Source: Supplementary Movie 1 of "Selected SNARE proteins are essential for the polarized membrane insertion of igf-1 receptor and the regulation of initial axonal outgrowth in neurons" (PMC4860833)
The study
The authors use cultured fetal rat hippocampal pyramidal neurons to ask which SNARE proteins act in membrane insertion of the IGF-1 receptor, early axon outgrowth and polarity.

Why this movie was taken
It is the wild-type Syntaxin6 condition, for comparison with a dominant-negative form (Syn6cyto) in another movie. The neuron was co-transfected with Syntaxin6-mCherry and IGF-1 receptor-GFP, deprived of growth factors for 4 h, then imaged at 37 °C with 20 nM IGF-1. One panel: a growth cone in TIRF, which shows fluorescence close to the coverslip. The signal should be receptor-GFP; the colours look like an intensity scale (not explained in the paper). A white arrow is drawn in the first frame; its meaning in the movie is not stated. Timing is unsure: methods say 2 frames per second for 2 min, a figure legend says 0.2 s intervals; no clock is printed. The white bar has no printed length (2 µm in the related figure).

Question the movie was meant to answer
Do vesicles carrying IGF-1 receptor-GFP fuse with the growth cone membrane in this condition, and if so where and how often?

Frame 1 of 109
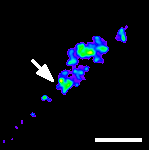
A growth cone, the motile tip of a hippocampal neurite, enlarges its surface by exocytosis: vesicles travel down the shaft on microtubules, dock beneath the plasma membrane, and fuse when SNARE proteins on the two membranes zip together. Fusion adds lipid for outgrowth and, for these vesicles, IGF-1 receptor; in other work, IGF-1 acting through this receptor and PI3K promotes such insertion and helps specify the axon. Syntaxin6 is a SNARE best known from the trans-Golgi network and endosomes, so it could act at the surface or earlier, in supplying the vesicles. Here the neuron carries extra wild-type Syntaxin6 and, after growth-factor deprivation, is given IGF-1.

At the start, receptor-GFP already lies near the adherent membrane in uneven patches across the growth cone, with a few separate spots strung along what is probably the neurite shaft and one isolated patch beyond the main body, perhaps in a peripheral extension that touches the glass. The compact bright spot at the growth cone's edge, near the arrow tip, could be a docked vesicle or a receptor cluster already in the membrane. One frame cannot separate these: fusion should appear as a brief brightening that spreads outward as it fades, whereas a vesicle leaving the evanescent field would dim without spreading.

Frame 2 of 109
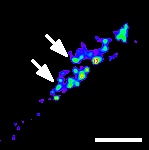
The growth cone's receptor-GFP is mostly mobile at this scale, suggesting that much of it rides in vesicles near the membrane rather than in fixed surface clusters. Within one frame, the broad distal patch dims and a much brighter compact spot appears at its edge, probably one or more vesicles arriving in the evanescent field; fusion would need a spreading fade next. Near the neurite entry, the shaft spot disappears and a similar one appears closer to the growth cone. If they are the same carrier, it moved about 0.5 µm (taking the bar as 2 µm), plausible for kinesin transport, but identity is unproven.

At the first arrow, the compact spot dims while a second, weaker peak rises about 0.3 µm away. A carrier moving or another arriving fits this better than fusion, since no halo forms. A second arrow now joins the first beside a modest patch. Neither site has flared strongly yet, so the arrows could mark separate sites where an event is about to begin.

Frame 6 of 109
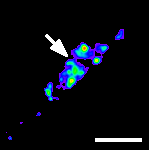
Two sites at the growth cone margin now behave as expected if vesicles deliver receptor to the surface, one more convincingly than the other. At the arrow nearer the shaft, receptor-GFP flares, then breaks within a frame or two into weaker patches. At the remaining arrow, the spot flares at the same time, stays compact and bright for one more frame, then gives way to a dimmer, broader patch about 1 µm long (if the bar is 2 µm). The brief hold fits a vesicle docked before SNARE-driven fusion, and receptor rises a little around each site as its center falls, as diffusion in the membrane would cause. However, the patch is lopsided and contains several peaks, so neighbouring vesicles could contribute.

The bright distal-edge spot from the last note dims in place without spreading and persists, arguing against full fusion there. The most distal patch fades without a halo, perhaps by leaving the evanescent field. The first arrow appeared two frames before its flare and left two frames after it, so the arrows probably bracket individual events.

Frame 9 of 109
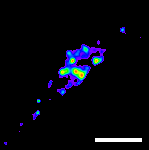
Receptor carriers probably keep arriving at and leaving the growth cone membrane, but none of the flares here clearly ends in fusion. Receptor-GFP gathers again close to the site last marked by the arrow, peaks over two frames, then shrinks to a still compact spot. A second vesicle could be using the same exocytic site, but an earlier carrier may never have emptied, which weakens the fusion reading there. A neighbouring spot at the margin brightens in parallel, then dims and stretches inward, which fits movement or partial spread. Near the neurite entry, a bright spot appears and almost vanishes one frame later without a halo, probably by moving on or leaving the evanescent field.

The distal-edge spot nearly disappears, then returns at the same place, suggesting a tethered vesicle or a repeatedly used docking site. Two bright spots then appear centrally where signal had been weak. No arrow marks these flares, so the authors may not count them as insertions.

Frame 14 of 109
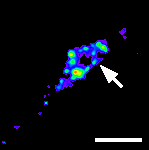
The carrier, or receptor cluster, at the distal edge of the growth cone probably withdraws or partly empties, and a delivery there may still be to come. Its receptor-GFP stays compact over several frames, flickering but recovering, then collapses within one frame to a dim streak about 0.5 µm long (if the bar is 2 µm), with only a weak peak left there now. A tethered vesicle that fuses could do this, but the membrane around the spot gains no receptor as it dims, so undocking or sliding along the edge fits at least as well. The new arrow appears while this site is still weak. The earlier arrows also preceded their flares, so it could mark an event about to begin.

In the central region, receptor flares, broadens for one frame, then becomes compact again, suggesting reshuffling or fresh arrivals rather than one clean fusion. Beyond the growth cone, receptor builds up in the isolated patch, splits into several peaks and then almost disappears, probably as carriers enter and leave a peripheral extension, or as that extension lifts off the glass.

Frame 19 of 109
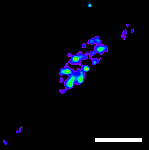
The arrow marks a delivery attempt: a carrier probably arrives at this distal-edge site and may insert its receptor. Receptor-GFP there rises for two frames to a compact peak, then declines in place over three, until only a dim remnant is left as the arrow disappears. In other neurons, receptor released by fusion fades over about 2 s while the surrounding membrane brightens slightly (PMC4217495). The decline here would last about 1.5 s at 2 frames per second, which fits slow or partial release, but the surroundings dim too, so retreat from the membrane fits equally well.

At the growth cone base, a vesicle or receptor cluster intensifies over several frames, then becomes a dimmer, elongated patch in one frame. Fusion is possible, but total receptor signal falls by more than a third in that frame and the brightest central clusters rearrange, so a shared change in coverslip contact or focus could contribute.

Successive shaft spots lie farther from the growth cone, hinting at dynein-driven return toward the cell body, although their identity is unproven.

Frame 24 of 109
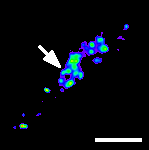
The neurite probably has a fresh supply of receptor carriers near its growth cone. Where the shaft was almost empty, several receptor-GFP spots appear in a line. Three hold nearly the same positions for two or three frames; the middle one then fades in place without spreading. This looks more like pausing or tethering near the membrane than steady transport, and weakens my suggestion of dynein-driven return.

Within the growth cone, receptor flares at one margin site in its shaft-facing half while its neighbours fade, then shrinks back to a compact spot, so fusion there is unconvincing. Many peaks then reappear. The same area brightens again and, as the arrow arrives, gives way to two weaker peaks, consistent with partial release or movement; the arrow could also precede an event. The brightest base spot dims but stays compact, arguing against full fusion. Because the distal edge brightens while the centre fades, whole-field focus drift is unlikely, although local changes in adhesion could contribute.

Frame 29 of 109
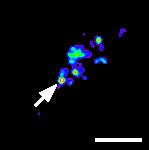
The growth cone may insert receptor at the marked margin site, but the carrier there could equally have left the membrane. Receptor-GFP first builds into an elongated patch, concentrates into a very bright compact spot at the arrow, then collapses within one frame to a small, dim patch that lingers for another frame. This fits a vesicle docking, then emptying. However, the patch is no wider than the spot and receptor around it falls as well, as in rapid undocking; receptor spread very thinly would be too dim to show. Distal receptor clusters stay bright during the collapse, so a whole-field focus change is unlikely. The arrow therefore came before its event, and the weaker peaks I read as partial release were probably only a prelude.

A second arrow, at the shaft-facing margin, also appears before its signal: a small spot arrives, then an intense one about 0.4 µm further in (if the bar is 2 µm), perhaps the same carrier entering from the shaft. It has not yet spread or faded. The shaft spots have largely vanished, so that supply was transient near the glass.

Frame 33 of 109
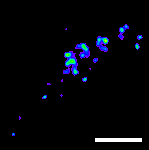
The growth cone may now have inserted receptor at the shaft-facing marked site, although its carrier leaves no visible spread. The intense receptor-GFP spot there collapses within one frame to a dim streak, then to a small remnant, as expected if a docked carrier fuses and its receptor disperses in the membrane. The streak covers little more than the spot and its neighbouring patch did before, receptor around it falls too, and an adjacent inner spot brightens simultaneously, so undocking or lateral movement fits as well. Other clusters stay bright, arguing against a whole-field focus change. The margin relabels briefly after the arrow disappears, perhaps as another carrier arrives, then fades.

An unmarked central spot flares for one frame and becomes a dimmer, elongated patch in place. Fusion is possible, but total receptor signal falls by about 40% in that frame, making reshuffling or loss of contact more plausible.

Carriers reappear along the shaft, one holding position for two frames and others later appearing nearer the growth cone; the supply is therefore intermittent. Small spots also appear beyond the growth cone, probably in a peripheral extension.

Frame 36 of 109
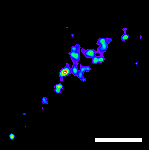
Receptor carriers probably advance from the shaft-facing margin to the neighbouring margin site marked earlier, where one may be docking again. Receptor-GFP appears at the place last marked, shifts about 0.3 µm along the margin in the next frame (if the bar is 2 µm), then brightens sharply almost in place, within about 0.1 µm of the earlier site. This fits transport followed by closer approach to the membrane at a reused site, although several carriers could be bunching there. It has not yet dimmed or spread, so fusion is not shown, and no arrow marks it. Behind it, a shaft spot pauses for two frames, then spots appear progressively nearer the growth cone, perhaps the same carrier resuming kinesin-driven movement.

In the central region, a compact peak surrounded by weak receptor signal gives way in one frame to scattered peaks and a faint band reaching toward the distal edge, which soon breaks up. Receptor released by fusion could contribute, but several separate peaks favour carrier reshuffling or changing membrane contact.

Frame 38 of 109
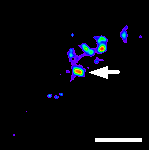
Receptor carriers at the shaft-facing margin probably move inward and gather at a new site, now marked by an arrow, where insertion may be about to begin. The very bright margin spot from the last note collapses in one frame to a dim, short streak and then almost vanishes. Meanwhile, receptor-GFP about 0.5 µm further in (if the bar is 2 µm) brightens as two adjoining peaks, which become one intense, slightly elongated patch. A carrier moving inward, or several converging, would do this. Fusion at the margin remains possible, but no halo forms and no arrow marks it. The marked patch has not yet dimmed or spread, so insertion there is not shown.

The shaft spots behind the margin fade together with it, so that region may also have lost close contact with the glass. A distal cluster instead brightens over both frames, arguing against whole-field focus drift and suggesting that carriers collect there too.

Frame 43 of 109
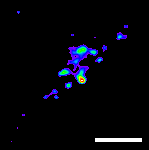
The growth cone probably delivers receptor at the marked site, but the vesicles there seem to act repeatedly rather than in one clean fusion. Receptor-GFP sharpens to an intense peak, then falls in one frame to a dimmer streak about 0.7 µm long (if the bar is 2 µm), as docking followed by partial release would do. The streak hardly exceeds the earlier patch, and the peak rebrightens one frame later, so the carrier may not have emptied or another may have arrived. As the arrow disappears, the brightest peak lies about 0.35 µm nearer the margin, suggesting a moving carrier or a neighbouring one.

The distal cluster breaks up and fades over several frames without a halo, while receptor gathers in the central region, perhaps through inward transport or local loss of contact.

At the base, carriers come and go, then line up again along the shaft. Earlier, bright shaft spots in consecutive frames lie about 1 µm apart, the second farther from the growth cone; dynein-driven return is possible, but their identity is unproven.

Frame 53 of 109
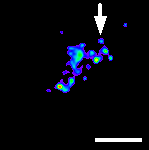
The growth cone probably shifts receptor supply between its shaft-facing margin and its distal edge, with no clean fusion yet at either. At the site marked last, the intense receptor-GFP spot gives way to a curved, dimmer patch, re-peaks nearer the center and then fades over several frames. Its limited spread and rebrightening fit partial release or movement of several carriers better than one complete fusion.

As the shaft empties, three bright spots gather within about 0.6 µm at the shaft-facing margin (if the bar is 2 µm), two of them within 0.15 µm of sites marked earlier. They dim nearly in place, but one flares again two frames later before vanishing. Tethered carriers moving slightly away from and back to the membrane would do this, and so would fresh arrivals at reused sites; a later peak nearer the shaft may be a new arrival. A distal spot brightens sharply as these dim, arguing against whole-field focus drift.

That distal spot then weakens but stays compact, while other spots appear about 0.5 µm away on either side, one beneath the new arrow. Carriers probably cluster there; since arrows have preceded events, insertion may still be to come.

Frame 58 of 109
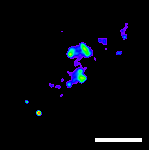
The growth cone may insert receptor at the marked distal site, where an isolated carrier makes the sequence easier to follow than in the crowded center. Receptor-GFP there climbs over two frames to the strongest peak of this interval, collapses within one frame to a small dim spot, and leaves only a faint patch. Approach, docking and emptying would do this, and the arrow again preceded the event. However, the carrier stays compact as it dims and the empty surroundings gain no visible receptor, so undocking is as plausible; receptor diluted across the membrane could be too dim to see. Neighbouring distal spots fade too, so local lifting off the glass could contribute, though central clusters stay bright.

A more distant carrier, probably in a peripheral extension, peaks one frame later and breaks into faint fragments without an arrow.

On the shaft-facing side of the growth cone, receptor flares and then becomes a broader patch, fitting partial release or merging carriers. Along the shaft, one carrier holds position for four frames, probably tethered, while another brightens abruptly almost in place, suggesting vertical approach rather than transport.

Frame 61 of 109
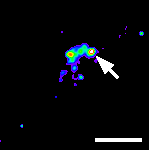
A receptor carrier may have docked at the newly marked site on the distal side of the central region, with insertion perhaps still to come. As the arrow appears, receptor-GFP there is only one of several modest peaks; it condenses into a small spot and then jumps in one frame to the strongest signal in the growth cone. The peak shifts by little more than 0.1 µm (if the bar is 2 µm), so approach toward the membrane fits better than sliding along it, although carriers could also be merging. It has not yet dimmed or spread.

Total receptor signal, however, falls by about 40% in the frame before this jump and doubles with it, and the opposite end of the cluster brightens too. A brief loss and return of focus or contact with the glass could therefore account for part of the change, although the marked peak ends well above its earlier level.

The shaft-facing patch shrinks to one compact spot, then nearly vanishes without a halo in the dim frame, as do the two shaft carriers, so departure and shared loss of contact cannot be separated.

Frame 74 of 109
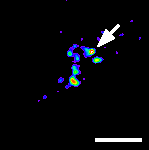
The growth cone probably loses or releases receptor at the marked site, then brings another carrier to almost exactly the same spot, suggesting a reused exocytic site. Within two frames the intense receptor-GFP spot collapses to a dim patch with its peak about 0.3 µm inward (if the bar is 2 µm); other carriers brighten meanwhile, arguing against focus loss. No halo forms, so undocking or inward movement remains possible. A later compact peak returns to that site, and a new arrow now marks it, but it has not yet dimmed or spread.

In between, receptor also returns to the isolated distal site marked earlier, within 0.1 µm. A carrier there brightens in place over several frames, then fades over two as the central patch also weakens. This second return supports preferred docking places, but shared loss of membrane contact is as plausible as fusion, which is not seen.

Shaft carriers pause behind the growth cone, then receptor appears nearer the base, where a bright elongated patch builds. Forward transport probably resupplies this region, although carrier identity is unproven.

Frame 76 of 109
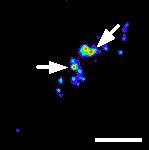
The growth cone may be starting to release receptor at the distal marked site, while a carrier probably approaches the membrane at a second site nearer the shaft. At the first, the receptor-GFP peak stays intense for one frame, then dims modestly without emptying. A neighbouring inner peak strengthens and comes to lie about 0.25 µm away rather than 0.5 µm (if the bar is 2 µm), so the broader patch could hold a converging carrier as well as spreading receptor; fusion is not established.

The second arrow again precedes its signal: receptor there is weak, then condenses in one frame into a compact peak that has not yet spread. The base patch fades over two frames and fragments, perhaps as carriers move inward toward this site, although peaks between them make identity uncertain. A distal carrier beside the first site nearly vanishes in one frame without a halo, favouring undocking. Several small spots appear farther out, probably in a peripheral extension, so whole-field focus loss is unlikely.

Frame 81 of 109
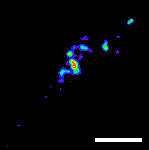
The growth cone probably releases receptor at the shaft-facing marked site, one of the more halo-like sequences so far. Receptor-GFP there builds almost in place over three frames, as a carrier docking or growing closer to the membrane would do, then collapses in one frame to a dimmer patch about 0.75 µm across rather than 0.5 µm (if the bar is 2 µm), spreading in more than one direction. Separate peaks within it mean that neighbouring carriers could contribute. One frame later, a bright elongated patch peaks at nearly the same point, suggesting incomplete emptying or another carrier using that site.

At the distal marked site, both peaks dim together without widening beyond the earlier patch. The outer peak then returns in place while a second lies about 0.7 µm inward, so carrier movement or retreat is as plausible as fusion. Both later fade to a thin streak.

A distant shaft carrier holds position for five frames before almost vanishing, probably tethered rather than travelling.

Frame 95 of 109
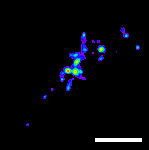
The growth cone keeps bringing receptor back to sites already used, then passes from dispersed receptor to a fresh gathering of carriers, without a clear fusion. The intense shaft-facing receptor-GFP patch is reduced to modest peaks, with no halo, so retreat from the membrane is as plausible as insertion. Several peaks then flare together and fade in one frame as total signal more than halves, which points to a shared loss of focus or contact. Two frames after that, a compact peak flares within 0.1 µm of the last marked site, becomes a dimmer patch, and gets no arrow; a carrier may be docking there again.

Receptor next lies in a broad, weak central patch with several small peaks, which could combine receptor diffusing in the membrane with carriers deeper in the evanescent field. Meanwhile a shaft carrier flares almost in place, then weakens, favouring vertical approach over transport. Spots line up along the shaft before intense peaks reappear, consistent with forward supply, although identity is unproven.

The brightest new peak, also at an earlier marked site, shrinks within two frames to a weak remnant while a neighbour about 0.27 µm away strengthens (if the bar is 2 µm) and another brightens at the margin. Lateral movement or partial release fits better than one clean fusion. No arrow is visible in this interval.

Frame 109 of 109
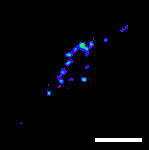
The growth cone keeps redistributing its receptor carriers to the end, with no convincing fusion here. The intense receptor-GFP peaks disperse, then dense adjoining patches gather centrally and separate into two clusters with a gap between them. One compact peak later becomes bright at the growth cone edge, then gives way to a weaker patch of two or three parts at the same site. Partial release could do this, but carriers moving apart or retreating fits equally well. The central patch re-forms, then gives way to a curved chain of weak spots in the last frame only, a momentary arrangement of carriers rather than a settled structure. No arrow is visible.

Taken together, the movie supports repeated receptor delivery at several sites, some probably reused: ten marked events at nine sites, all within the first 80 frames. Near-membrane receptor signal has meanwhile fallen by roughly two thirds, probably through bleaching as well as any loss from the surface, so late events would be harder to see. Their rate depends on the uncertain timing, and few have a clear spreading fade. Syntaxin6's contribution can only be judged against Syn6cyto.

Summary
The growth cone receives receptor-GFP carriers from the neurite shaft, holds some near the adherent membrane and probably inserts part of their receptor during IGF-1 stimulation. Time zero is frame 1; paired times assume 0.5 s or 0.2 s per frame. Ten arrows mark single events, each opening up to three frames before its strongest signal and usually lasting five frames. Two margin sites flare at frames 3–4 (1–1.5 or 0.4–0.6 s) and then disperse. A distal-edge site peaks at frame 16 (7.5 or 3 s) and fades over three frames. Two margin sites peak at frames 26 and 29 (12.5 and 14, or 5 and 5.6 s) and collapse within a frame. A central site peaks at frame 40 (19.5 or 7.8 s), dims and rebrightens. An isolated distal site peaks at frame 55 (27 or 10.8 s). Another site flares at frame 61 (30 or 12 s) and again by frame 75 (37 or 14.8 s). A shaft-facing site stays bright over frames 77–79 (38–39 or 15.2–15.6 s), then widens. No later event is marked, while carriers regroup and signal keeps declining to frame 109 (54 or 21.6 s).

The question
The movie answers partly. Vesicles probably fuse at the growth cone margin and center, but only three marked events, ending around frames 5 (two sites) and 80, gain receptor around the site as its center falls. In the others, including the isolated distal site, center and surroundings dim together, so undocking or loss of contact is as likely as fusion; receptor below the display floor would also be missed. Marked flares do not spread more often than unmarked ones, and about as many unmarked flares reach full brightness. Ten marked events at nine sites give about 11 or 28 per minute, as candidates, not confirmed fusions. The companion movie, probably the Syn6cyto condition, carries only three arrows in the same number of frames, all in its first 38. That direction fits fewer insertions without normal Syntaxin6, but it is one growth cone per condition.

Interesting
First, flares return to the same places within about 0.1 µm, notably the site of frames 61 and 75, the distal site of frames 55 and 67 and the margin site of frames 26 and 36, more often than scattered local positions would. This could mean reusable exocytic sites, or one carrier bobbing near the membrane; coarse camera pixels may exaggerate the match. In older neurons, one vesicle can release receptor repeatedly at one place, but persistent events appeared only after 10 days in culture (PMC4217495). Confidence is good for recurrence, low for reuse. Receptor tagged outside the cell with pHluorin, imaged with an exocyst marker, would test it.

Second, some shaft carriers hold position for four or five frames, around frames 58 and 80, and others brighten in place. Tethering may hold a reserve behind the growth cone, though occasional similar spots appear off the neurite. Confidence is moderate for pausing, low for its function. Simultaneous TIRF and widefield imaging with labelled microtubules would separate pausing from vertical movement.

Third, near-membrane receptor signal falls by about two thirds from the first ten frames to the last ten. The companion movie falls at least as much, so bleaching is the likeliest cause and a Syntaxin6-specific loss is not supported. Fewer detectable carriers may partly explain why no event is marked after frame 80. A membrane marker and bleaching controls would tell.

